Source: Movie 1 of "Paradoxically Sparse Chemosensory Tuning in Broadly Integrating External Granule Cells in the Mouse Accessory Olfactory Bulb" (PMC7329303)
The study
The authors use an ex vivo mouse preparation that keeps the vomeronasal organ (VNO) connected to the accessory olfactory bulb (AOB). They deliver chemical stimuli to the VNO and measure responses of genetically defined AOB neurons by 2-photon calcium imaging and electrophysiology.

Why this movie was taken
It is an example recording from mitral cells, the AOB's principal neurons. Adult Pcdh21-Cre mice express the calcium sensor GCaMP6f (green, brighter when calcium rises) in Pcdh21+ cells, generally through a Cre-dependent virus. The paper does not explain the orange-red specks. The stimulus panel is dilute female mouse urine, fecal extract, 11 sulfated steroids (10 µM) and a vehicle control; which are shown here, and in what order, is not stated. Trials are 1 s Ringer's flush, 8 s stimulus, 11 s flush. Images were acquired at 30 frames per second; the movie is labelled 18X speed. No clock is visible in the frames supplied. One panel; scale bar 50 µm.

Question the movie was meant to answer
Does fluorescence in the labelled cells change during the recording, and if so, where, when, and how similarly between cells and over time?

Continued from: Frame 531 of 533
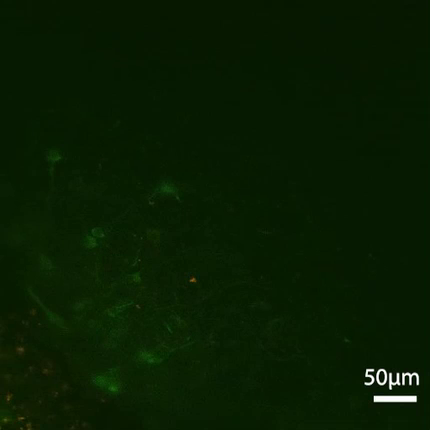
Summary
Mitral cells turn VNO sensory input into patterns of firing. GCaMP6f reports the calcium that accompanies it. No clock is shown; 20 s trials recurring about every 34 frames suggest roughly 0.6 s per frame. Labels follow a nearly fixed grid: responses begin three or more frames after some early labels but at, or a frame before, several later ones, so they do not measure latency.

A6940 and Q1570 recruited small, different ensembles; Q3910 briefly touched the Q1570 cell's dendrites, then mainly the A6940 ensemble (to frame 123). Fecal extract lit a dense dendritic mesh within a few frames (123–131), followed by selected somata (143–149). E1050 mainly drove one soma (about 169). Mix, probably pooled steroids, recruited many cells (197–211). E4105 (by 245) and A7864 (by 313) reactivated the E1050 cell, whereas MeOH, probably vehicle, evoked no clear response. E0893 recruited another cell and may have sustained the E1050 cell; A7010 was weak (to 381). P3817 recruited more cells than P3865 (to 461). Female urine evoked another broad, staggered response (463–487), and P8168 at most a small, late rise in two cells (504–520).

Falling input and calcium clearance probably explain much of the recovery. In the authors' directly depolarised mitral cell (Movie 4), fluorescence halves in about 2 s, so somata taking 10 s or more probably kept firing or receiving input.

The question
Yes, fluorescence changes repeatedly, in dendrites and somata of the mesh and along the border near the specks, mostly during or soon after labelled stimuli. Similarity between cells is limited. Feces (125–149), Mix (197–211) and urine (463–487) recruit many cells; single ligands recruit fewer, partly overlapping sets. The closest single-ligand matches are A6940 with Q3910 and P3865 with P3817. Onset and decay differ even between neighbours. The steady cell does not follow the stimuli, but loses about a quarter of its contrast between about 300 and 360.

The movie answers clearly that fluorescence changes, and where and roughly when. It answers only partly how cells compare: each label appears once, residual calcium carries into later trials, some cells (notably the triangular soma) also fluctuate between stimuli, and slow focus drift affects the later trials. It cannot establish reliable tuning.

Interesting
1. One mitral cell responds to E1050, E4105, A7864 and P3817, perhaps weakly to E0893, and little to P3865. One broadly tuned receptor could supply part of this: V1rj2 and V1rj3 both respond to E1050 and A7864 (PMC4501179). Pooled glomerular inputs are the alternative. Confidence is moderate for the pattern, low for the cause. Randomised repeats with longer gaps, then glomerular imaging with the cell's dendrites filled, would test this.

2. Dendrites often brighten slightly before somata, though not always: one fecal-responsive soma rises in step with the mesh, and urine drives some somata and dendrites together. More striking are somata that rise or persist around or after label offset (143, 211, 313–335, 487). Persistent firing, known in AOB mitral cells (PMC4684409), or released inhibition could contribute alongside compartment size. Confidence is moderate in the persistence, low in the mechanism. Fast imaging of one identified cell with simultaneous somatic recording would separate calcium handling from spiking.

3. Neighbouring cells can move in opposite directions: the stalked cell starts to dim while the adjacent pair still rises late in Mix (about 202–206), as does the E1050 soma beside a branching cell during P3817 (about 436–444). Lateral inhibition is possible, but so are independent inputs. Confidence is low. Paired recordings, or GABA-A receptor blockade in the AOB during repeats, could test this.

